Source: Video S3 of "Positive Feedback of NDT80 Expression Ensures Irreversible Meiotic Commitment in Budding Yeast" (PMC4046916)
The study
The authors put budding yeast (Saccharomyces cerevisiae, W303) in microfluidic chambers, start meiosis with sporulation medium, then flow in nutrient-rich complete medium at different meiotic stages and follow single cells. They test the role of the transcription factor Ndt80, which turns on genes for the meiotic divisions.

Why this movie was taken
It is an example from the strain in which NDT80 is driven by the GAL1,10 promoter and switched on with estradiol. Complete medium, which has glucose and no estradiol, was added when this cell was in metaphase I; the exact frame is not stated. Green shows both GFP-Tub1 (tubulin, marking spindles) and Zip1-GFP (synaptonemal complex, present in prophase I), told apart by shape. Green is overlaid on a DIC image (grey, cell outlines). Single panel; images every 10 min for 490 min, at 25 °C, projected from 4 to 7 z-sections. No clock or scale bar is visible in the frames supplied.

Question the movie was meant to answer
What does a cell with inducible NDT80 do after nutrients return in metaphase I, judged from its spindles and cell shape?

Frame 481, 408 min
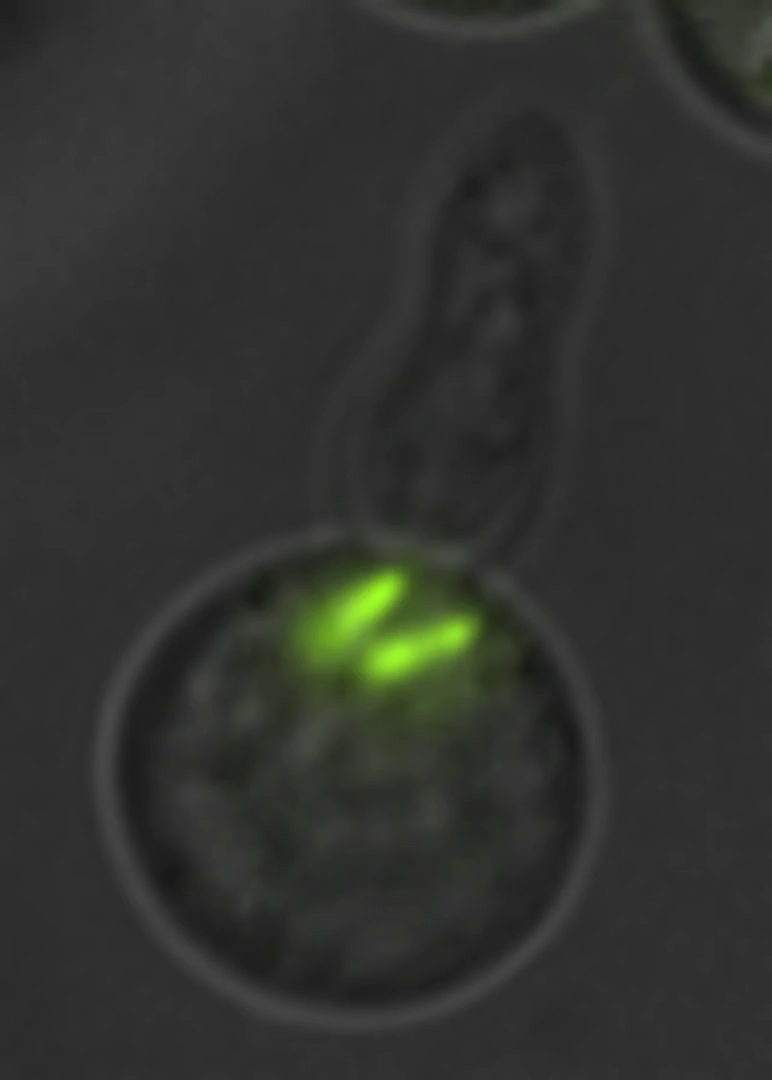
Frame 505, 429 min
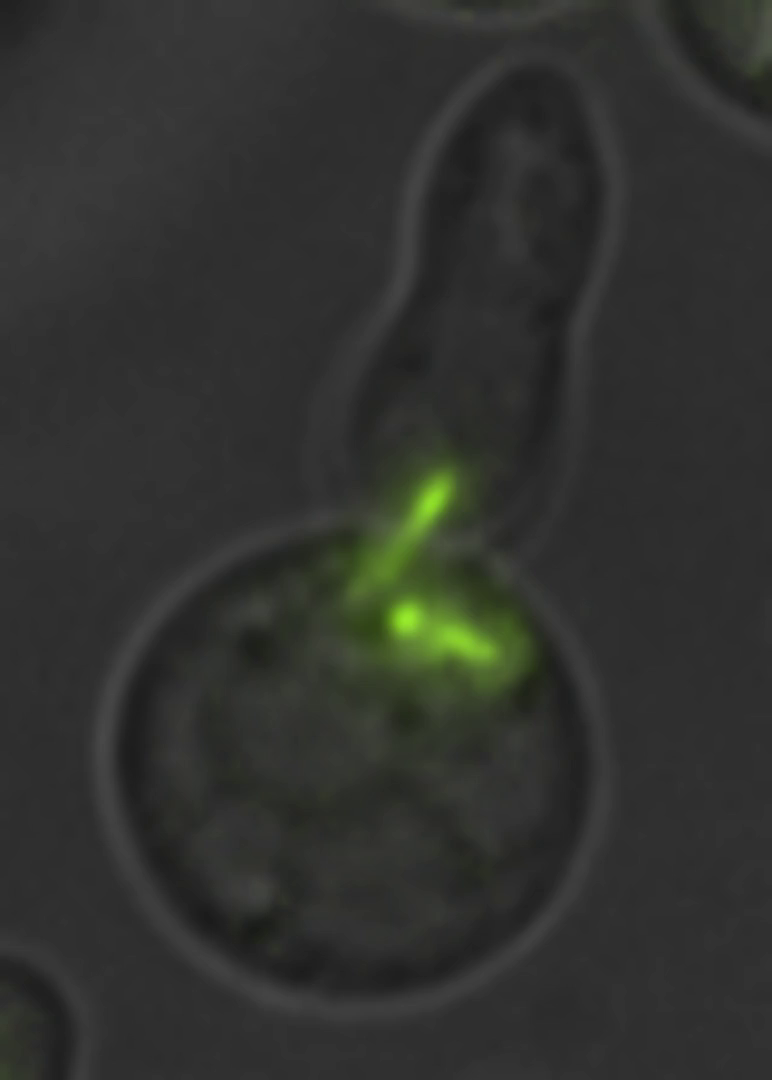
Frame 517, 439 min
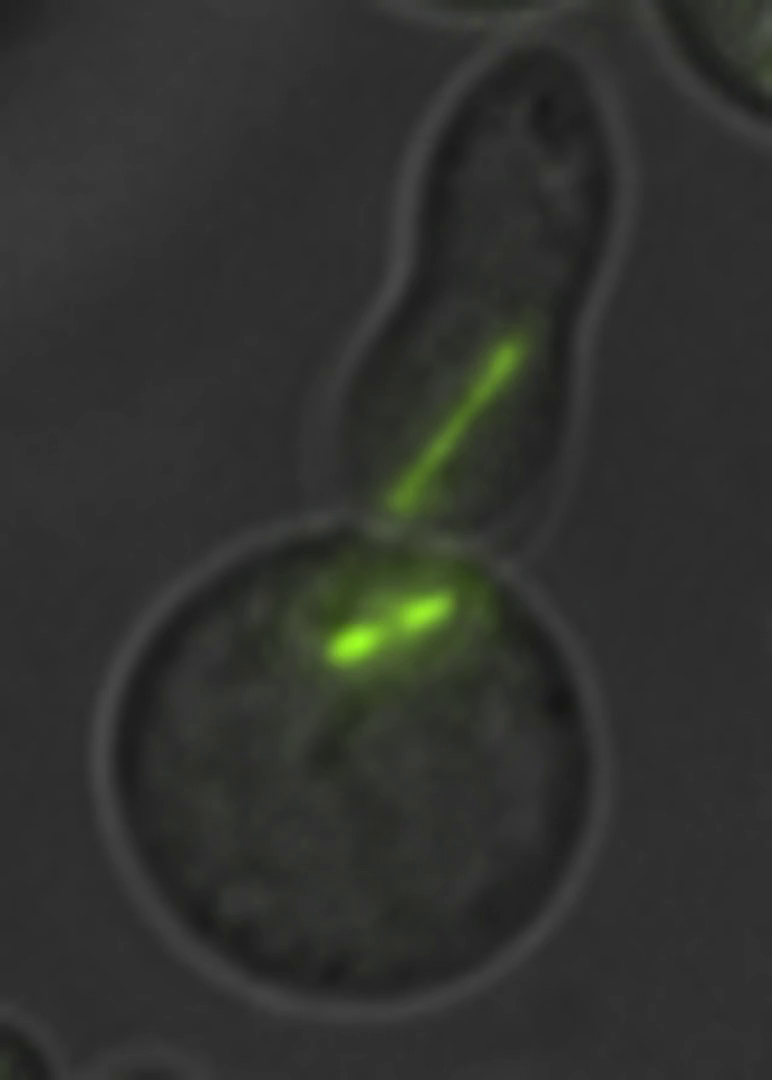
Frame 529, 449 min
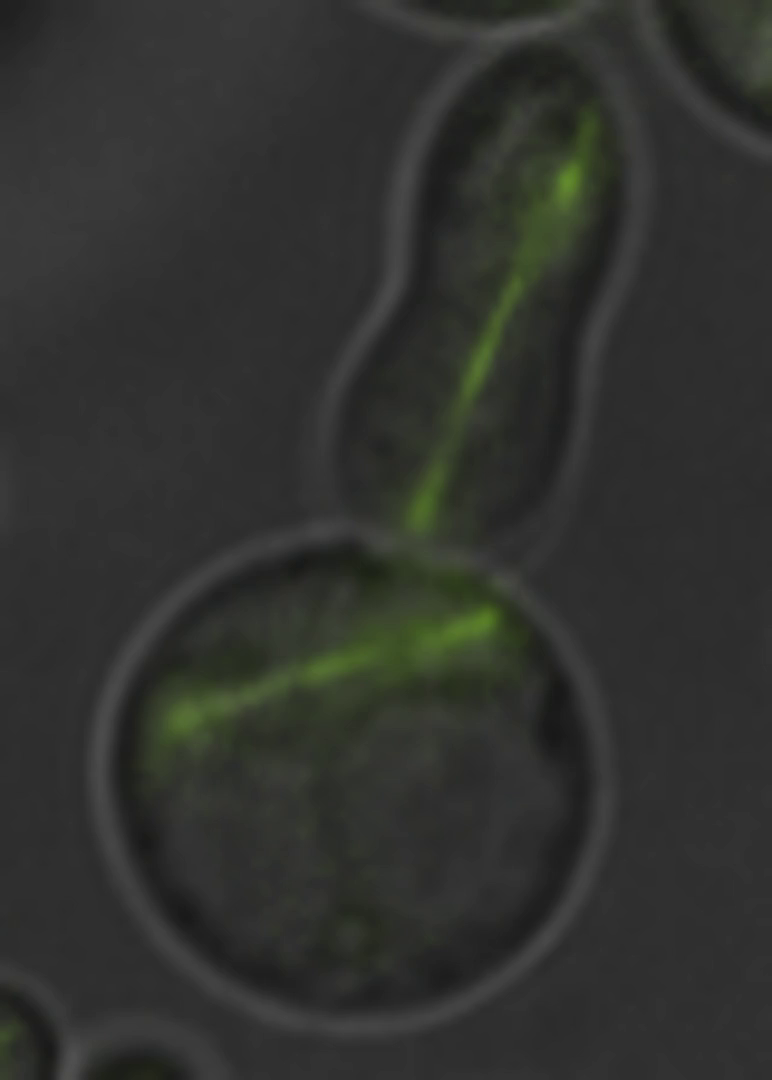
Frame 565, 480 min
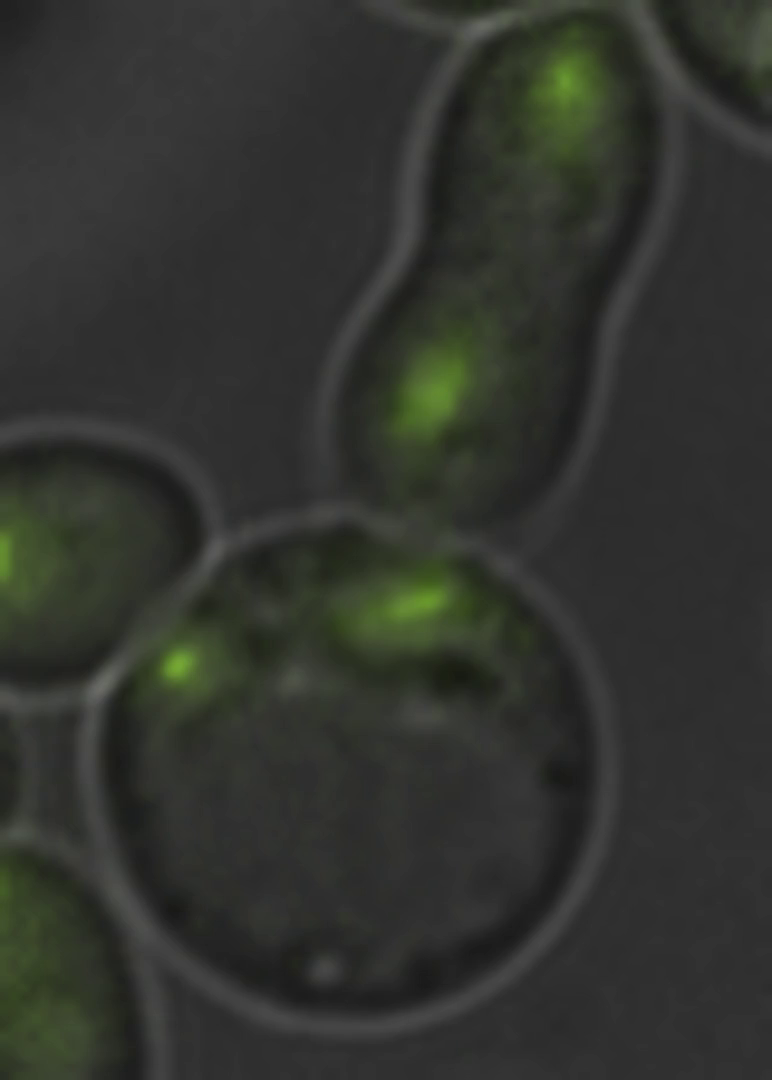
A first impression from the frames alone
The bud takes in both poles of one spindle and so probably both products of one meiosis II nucleus. Seen: the spindle spans the neck at 429 min, both poles lie in the bud at 439 min, and it elongates along the bud at 449 min with its rear pole just inside the neck. Two arrays remain in the bud at 490 min, with two more in the mother. Established: vegetative spindles normally keep one pole in the mother by asymmetric Kar9 and dynein loading. Inference: both poles of a meiosis II spindle may load pulling factors, or nothing holds the mother-side pole. Mother and bud would then differ by homologs rather than receive equivalent sister sets, a segregation pattern unlike either mitosis or meiosis, with a risk of loss of heterozygosity.

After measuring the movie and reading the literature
One whole dividing nucleus moves into the bud
After leaving meiosis halfway with two nuclei, this one yeast cell grew a bud, and one spindle with both its ends passed into the bud and divided there while the other divided in the mother, an outcome the authors had already counted in 32 of 100 such cells.

A diploid yeast cell that abandons meiosis after the first division has two nuclei but makes one bud. In this one cell, one nucleus goes entirely into the bud.

What cannot be tested comes first. The strain carries no pole, DNA or replication marker, so the movie cannot show which chromosomes moved, whether they had been copied, or what moved them.

What is seen supports the first reader, 1 of 1 cell. Only four exposures lie in the marked window. Against the mother outline, the leading spindle straddles the neck at 429 min, and at 439 min its ends lie 201 and 3 px outside. It elongates along the bud at 449 min while the second spindle elongates in the mother. The rear end is at the neck within error at 439 and 449 min, which alone would not settle the matter. Afterwards it lies 79-99 px inside the bud, and each compartment keeps two arrays. The same measurement finds the pole that stays in the mother in both one-spindle control cells.

The paper already reports this. It counts three segregation classes and gives 32% of 100 cells to one nucleus dividing in the mother and one in the bud, with Fig. 8C as example. Fig. 4C shows stills of this very cell, and 33% of cells fed in metaphase I bud after meiosis I. The Video S3 legend says instead that one nucleus divides across the neck; the movie contradicts it, and this looks like a captioning slip.

The interpretation is partly right. 'Meiosis II nucleus' is probably wrong: Mcm7 re-entered nuclei in 92% of 27 cells of a related strain, and 74% of 100 cells showed replicated chromosome III. Yet 26% showed only two dots, so this cell could be an exception. The idea that mother and bud differ by homologs has some support. With one chromosome III copy tagged, about four dots lie along one spindle and none on the other in 3 of 3 example cells, and in the one class-C example all are in the bud. These are selected images, and they speak for centromere-linked regions only. The authors do not say it.

Why both ends pass the neck is untested. Lost Kar9 or dynein asymmetry is possible, and so is competition of two nuclei for one neck. The nearest other work is Candida cells with two spindles, where only one crossed the neck in 6 of 13 divisions, and binucleate yeast zygotes, which also enter anaphase out of step. What remains new is an unstated consequence of a published figure. Low interest as a discovery.

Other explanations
1. One pole stays in the mother, hidden in projection. For: rear end only +3 px at 439-449 min. Against: the rear array then lies 79-99 px inside the bud, with two arrays still in the mother. About 3%.
2. One nucleus across the neck and one in the mother, as the Video S3 legend says. For: the legend, and the spindle spanning the neck at 429 min. Against: the 2:2 array count afterwards, not 3:1, and Fig. 4C. About 2%.
3. True meiosis II inside a bud, no re-replication. For: two short spindles after anaphase I; 26 of 100 cells with only two dots. Against: budding, Mcm7 and LacO data. About 20-25% for this cell.
4. Cause: both poles loaded with Kar9/dynein, or no mother-side anchor, versus plain competition of two nuclei for one neck, versus late insertion into an already long bud. All fit; none is tested in the movie or paper. Not ranked.
5. Frame or drift artefact: held frames are regular, mother centre moves by 15 px or less. Rejected.

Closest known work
PMC4046916 (source, opened): same strain, same cell, same outcome counted. Left unstated: the homolog consequence and the cause.
PMC3958355 (opened, passages): Candida albicans tetraploid cells with two spindles and one bud; in 6 of 13 divisions only one spindle crossed the neck. Same sharing of one neck; whole-spindle entry into the bud not described in the passages read.
PMC6602339 (opened, passages): binucleate S. cerevisiae zygotes; anaphase asynchronous in 59.6%, spindle disassembly simultaneous in 83.3% of 47. Matches the staggered anaphase here; not about whole-nucleus entry.
PMC7895971 (opened, passages): Kar9 asymmetry; old pole goes to the bud in 98% of normal cells, the norm departed from.
PMC4450052 (opened, passages): asymmetry of Bub2/Bfa1/Tem1 on poles; a different question.

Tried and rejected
Looked for a rear pole left in the mother, a bundle across the neck at 439-449 min and a third array in the mother; none found. A fixed threshold merged the two spindles before 429 min and the background-subtracted one broke the thin 449 min spindles into pieces, so ends, not lengths, are used there. The 'green' view mixes DIC with fluorescence and was not measured. Literature searches found no later paper on whole-spindle entry in such cells; they cover open-access titles and abstracts only.

